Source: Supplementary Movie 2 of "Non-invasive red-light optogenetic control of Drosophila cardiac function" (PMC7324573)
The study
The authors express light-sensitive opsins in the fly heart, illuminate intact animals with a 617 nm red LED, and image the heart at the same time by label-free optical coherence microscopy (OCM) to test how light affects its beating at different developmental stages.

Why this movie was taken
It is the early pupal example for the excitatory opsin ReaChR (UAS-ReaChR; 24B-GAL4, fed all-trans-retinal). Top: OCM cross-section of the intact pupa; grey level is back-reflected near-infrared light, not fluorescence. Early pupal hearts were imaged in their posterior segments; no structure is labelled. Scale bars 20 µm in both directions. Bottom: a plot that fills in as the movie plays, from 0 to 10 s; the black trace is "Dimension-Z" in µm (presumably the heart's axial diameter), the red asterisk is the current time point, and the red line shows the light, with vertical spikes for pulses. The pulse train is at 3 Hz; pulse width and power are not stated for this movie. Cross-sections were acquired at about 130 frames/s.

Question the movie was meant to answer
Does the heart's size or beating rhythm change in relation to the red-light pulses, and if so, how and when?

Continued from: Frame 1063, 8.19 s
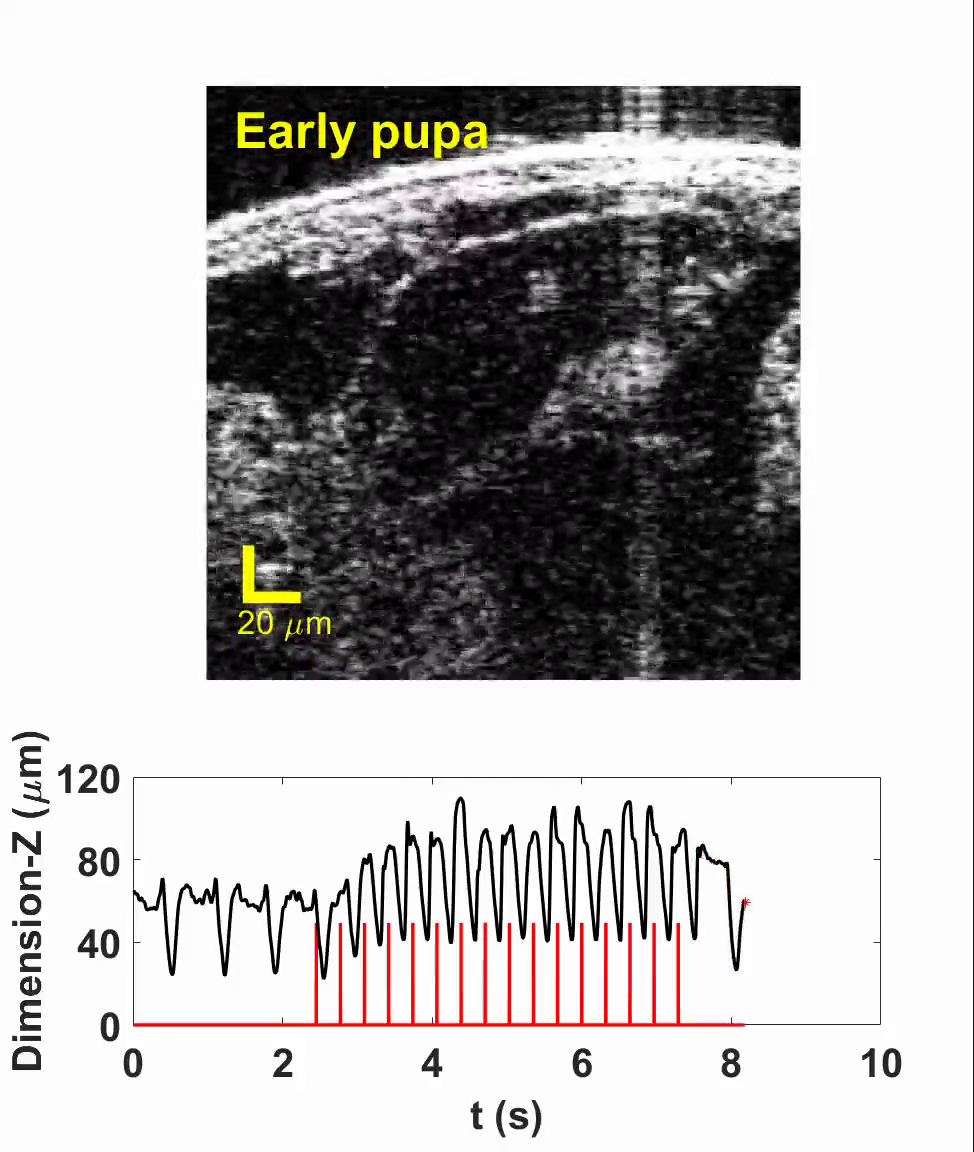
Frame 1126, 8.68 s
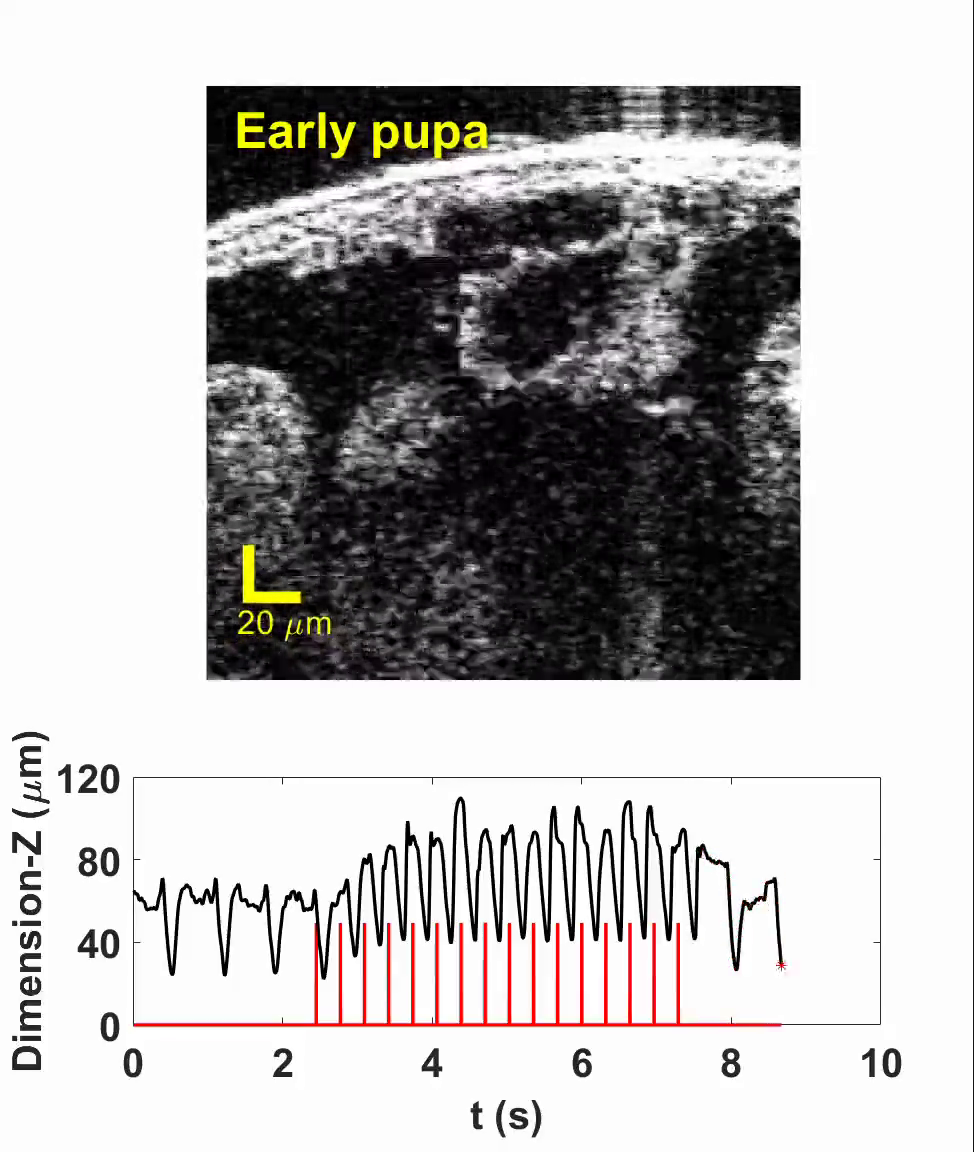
The heart has returned to its native cycle: it rests, swells and fires a second unlit beat. The tube stays near 57-61 µm until about 8.44 s, swells to about 71 µm by 8.60 s, then collapses to about 29 µm by 8.68 s. Resting size and depth of closure are both close to baseline, so the enlargement depended on the pulses rather than on lasting remodelling of the wall. The displaced fat body also slides back toward the heart during this beat, which fits a temporary shift of the abdomen.

The pre-contraction swelling has returned, with the ventral wall pushed downward before it shortens. That again favours a neighbouring segment contracting first. Its loss during pacing could mean that light activated segments more nearly together, but it has come back along with the original section, so the two explanations remain tangled.

The next minimum should fall near 8.7 s, about 0.63 s after the last. That nearly matches the last native interval before pacing, about 0.64 s, so the pacemaker's timing already looks native. The small luminal scatterer was gone by 8.27 s, as expected of a hemocyte swept out of the section, though its identity remains a guess.

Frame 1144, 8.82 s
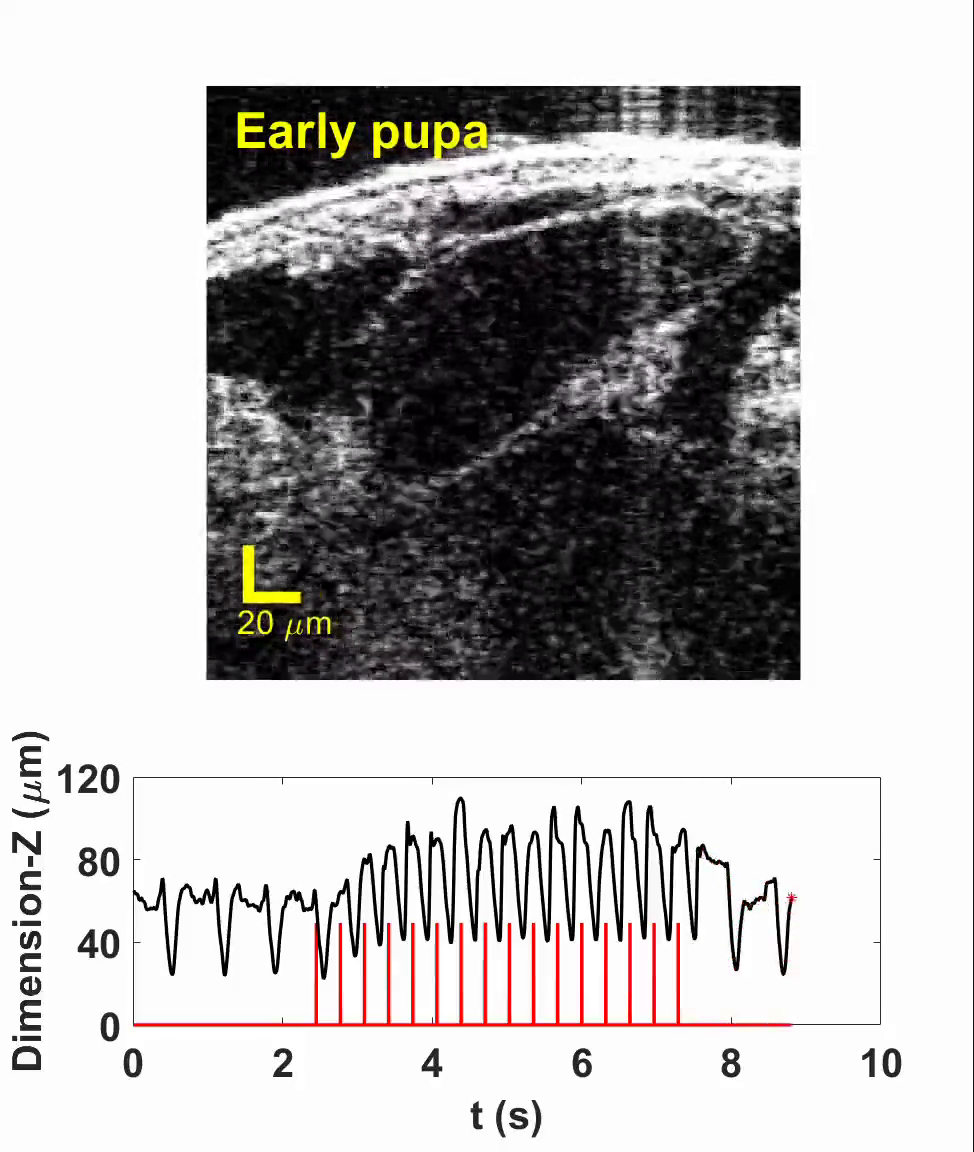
The heart completes its second unlit beat and relaxes, with both its depth and its reopening back at baseline. The tube bottoms near 24 µm at about 8.70 s, matching the pre-light beats and slightly deeper than the 27 µm of the first unlit beat. Contraction depth has therefore recovered within two beats. This minimum comes about 0.63 s after the last, close to the final native interval before capture, so only the first unlit beat was clearly early.

Reopening starts slowly, then passes through 37 and 50 to 62 µm in about 0.1 s, the native speed. Fifteen light-driven beats thus left no visible slowing of relaxation, which suggests that calcium clearance and elastic recoil are intact.

The lateral wall again compresses the rounded mass, and lumen opens between the dorsal wall and the granular mass. An oblique strand extends from the ventral wall beyond the narrowed lumen, then borders the reopened tube, so the sideways strand noted earlier may partly be ventral wall or attached septum rather than alary muscle.

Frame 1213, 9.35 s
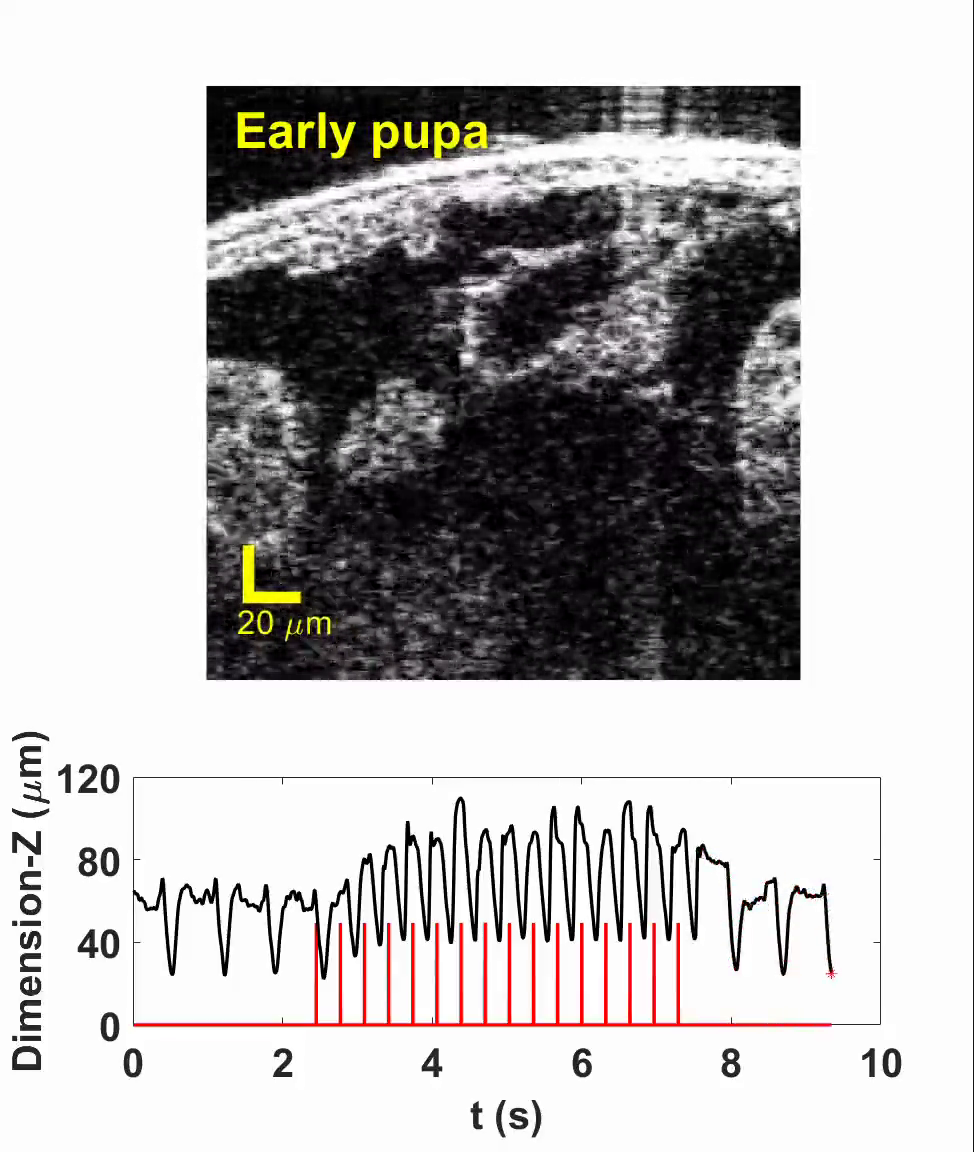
The heart rests, swells briefly and fires a third unlit beat, so its own pacemaker is again running the full native cycle. The tube refills to about 66 µm by 8.92 s, rests at 62-63 µm until about 9.2 s, swells to about 68 µm near 9.25 s, then collapses to about 25 µm by 9.35 s. This closure falls about 0.65 s after the last minimum, following intervals of about 0.56 and 0.63 s. Intervals of 0.63-0.65 s resemble the last native one of about 0.64 s, so the light's effect on timing seems confined to the first unlit beat.

The swelling is smaller than in some earlier beats, but it has now preceded two successive unlit contractions, again consistent with filling by a neighbouring segment. The resting tube holds its size instead of narrowing slowly, so that drift is variable rather than a fixed part of the cycle.

As the wall tightens, the dorsal side pulls off the body wall, the granular mass rises with the ventral wall, and the rounded mass returns to the vacated space, as before the light.

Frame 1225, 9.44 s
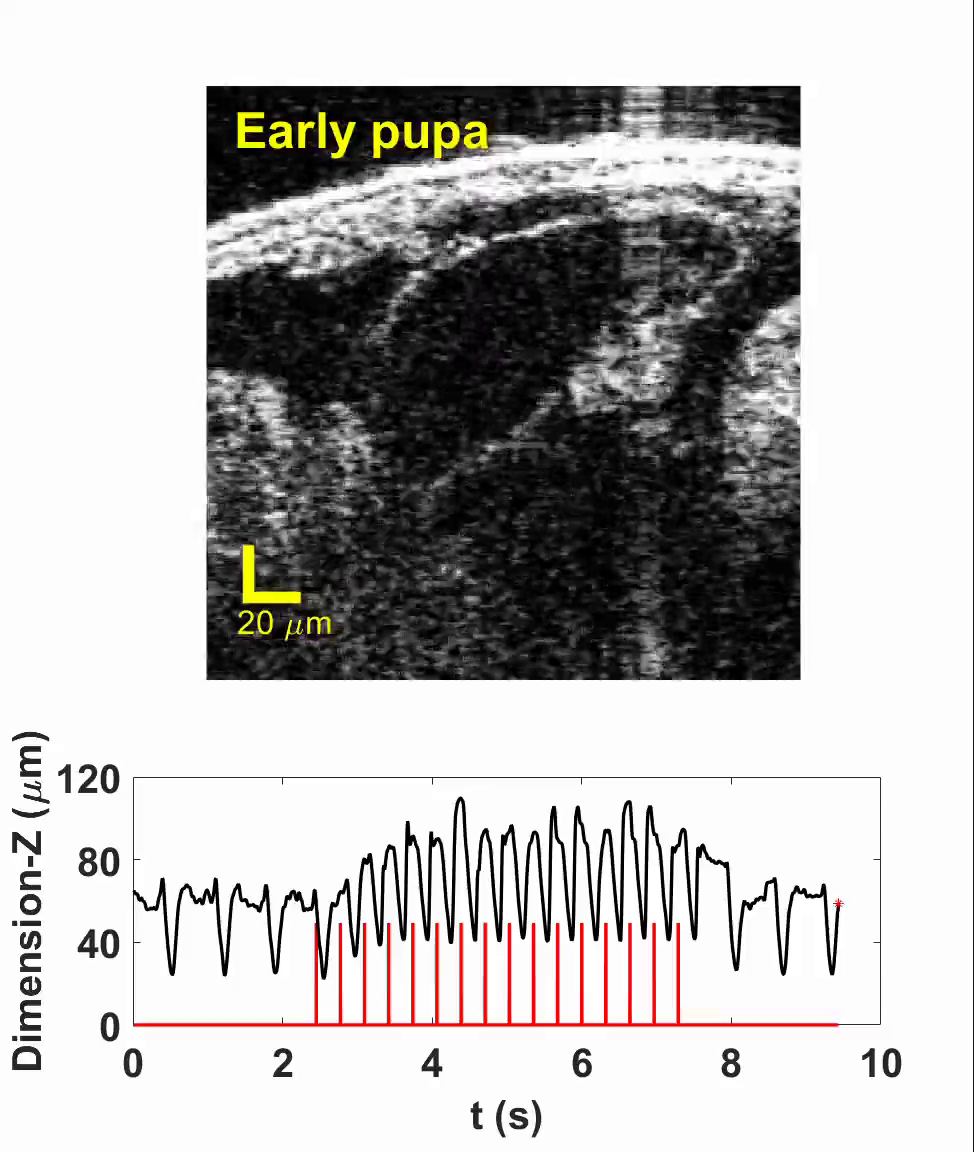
The heart ends its third unlit contraction and relaxes just as it did before the light. The tube bottoms near 24 µm at about 9.35 s, then widens through 27 and 35 to 48 and 59 µm by 9.44 s, slowly at first and then fast. The beat-to-beat interval, about 0.65 s, stays close to the 0.64 s seen just before the train took over, so the pacemaker is steady rather than still recovering.

The slow start suggests that some cross-bridges still hold while calcium falls, before recoil and inflow dominate. The crumpled lateral wall smooths and thins as it stretches, and the dorsal wall returns to the body wall. A short strand links the granular side of the ventral wall to neighbouring tissue while the tube is small, then fades as that side descends; it may be suspensory tissue helping reopening. The oblique strand forms the lumen's lower edge throughout, favouring ventral wall.

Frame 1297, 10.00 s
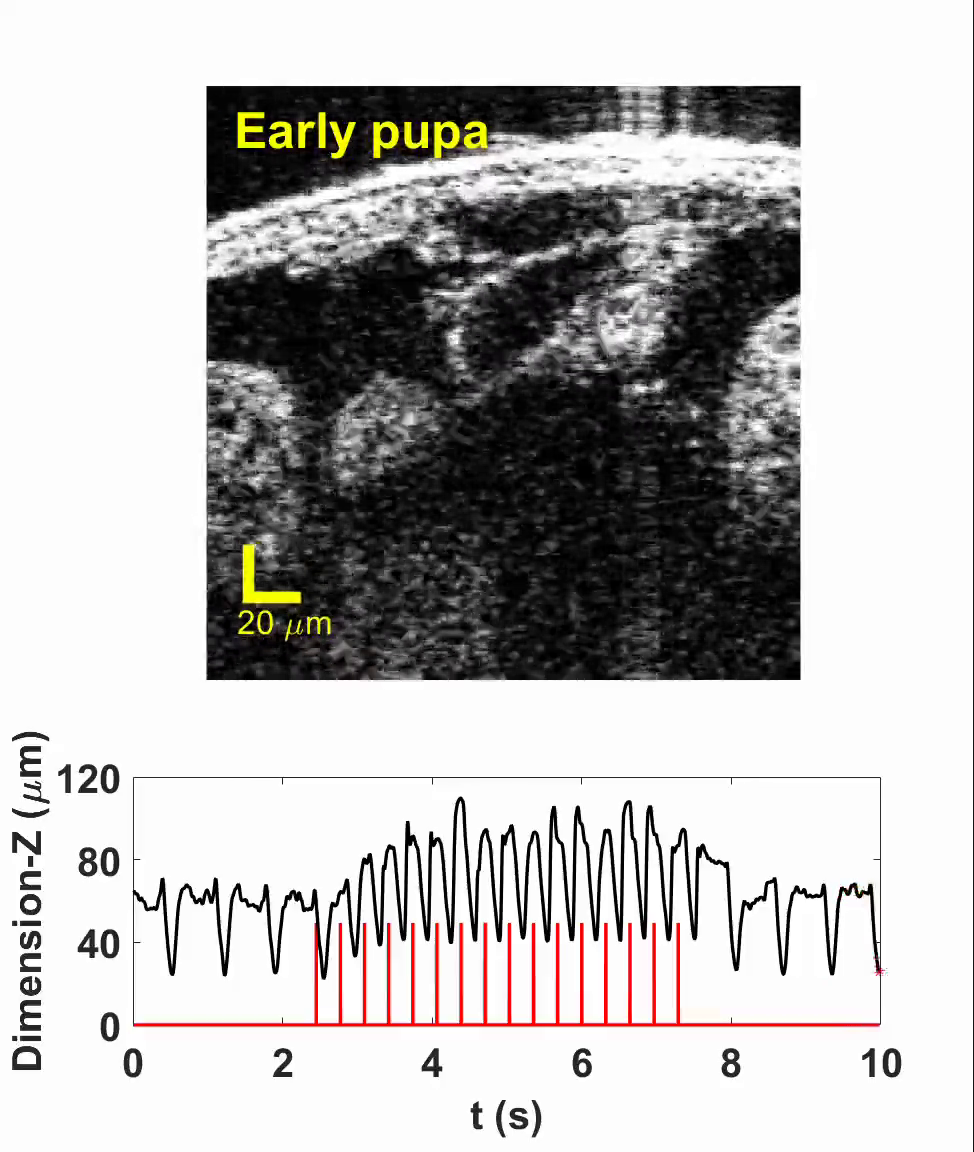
The heart fires a fourth unlit beat at close to its native interval, so its own pacemaker has recovered. The tube refills to about 67 µm by 9.63 s, stays near 62-65 µm, peaks near 68 µm just before 9.9 s, then collapses to about 26 µm by 10.00 s. That is about 0.65 s after the last minimum, near the 0.64-0.7 s seen before light; the recording ends before reopening.

The faint lateral wall seems to move inward by about 3 µm between 9.72 and 9.81 s while axial size holds. The pre-beat swelling may therefore partly be the tube rounding as its wall tightens, not only inflow from a neighbouring segment.

Overall, red light paced the heart one-to-one at about 3 Hz, with a larger tube in section and displaced surrounding tissue, and all of these faded soon after the last pulse. The timing fits ReaChR depolarising cardiomyocytes directly, though without an opsin-free or retinal-free control the movie alone cannot prove it. The size change could come from filling, from body-wall movement that brought a wider part of the heart into view, or from both.

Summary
The early pupal heart is a myogenic tube. Cardiomyocytes shorten and squeeze hemolymph onward, then the tube reopens by recoil, suspension or inflow. Before light, it beat about every 0.64-0.7 s (near 1.4 Hz), resting at 55-68 µm, swelling briefly to about 70 µm and closing to about 24 µm (minima near 0.52, 1.22 and 1.90 s).

Sixteen pulses ran from about 2.45 to 7.31 s. The first met a native beat already starting. Each of the other fifteen was followed by wall movement after about 0.07-0.1 s and full contraction after about 0.2 s, consistent with ReaChR depolarising cardiomyocytes to threshold. By about 4 s the tube measured roughly 90-110 µm when filled and 41 µm when closed. Meanwhile the granular mass left the section, the neighbouring fat body slid outward by about 15 µm and a deep layer appeared.

After the last driven beat, near 7.5 s, the tube stayed open near 80 µm, then beat unaided at about 8.07 s. Later minima near 8.70 and 9.35 s, and a closure under way at 10.00 s, show a native cycle with baseline size and surroundings.

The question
Yes: both rhythm and measured size changed with the pulses. Rate rose from about 1.4 to 3 Hz, one beat per pulse, with capture clear from about 2.8 s and lost once pulses stopped. The filled tube enlarged over the first few beats and plateaued, while closure became shallower; both returned to baseline within about two unlit beats. The traces in the 4.54 and 8.68 s frames show pacing and release, and 1.90 and 10.00 s the native states.

The movie answers clearly for timing in this animal, but only partly for size, because the tissue in section changed, and for mechanism, because it has no opsin-free or retinal-free control. In the same paper's movie of an early pupa carrying the inhibitory opsin NpHR, red light stops the heart instead, which argues against light itself driving these beats.

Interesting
First, the tube measures larger despite less filling time. Opsin in body-wall muscle, also driven by 24B-GAL4, could shift the abdomen and bring a wider segment into section, or distend the heart; inflow may also change. The shift of surrounding tissue builds up and fades with the enlargement, and the paper's ReaChR larva and late pupa show similar tissue shifts and larger tubes. A section shift is likely; how much real filling adds is unknown. Heart-restricted expression (Hand- or tinC-GAL4) and volumetric OCM would separate these.

Second, the native pre-beat swelling is lost during pacing. Light may activate segments together, abolishing a travelling wave, although distension or the changed section could hide the swelling, and wall tightening may contribute to it. Confidence is low; longitudinal OCM or calcium imaging with local illumination would test it.

Third, the pacemaker shows no pause after pacing. Only the first unlit beat is early, about 0.56 s after the last driven one; the next intervals (0.63-0.65 s) match the last native interval before capture (0.64 s). Residual current or stretch may advance that one beat. Confidence is low, from one train; vary train length and pulse width, and compare electrical pacing.

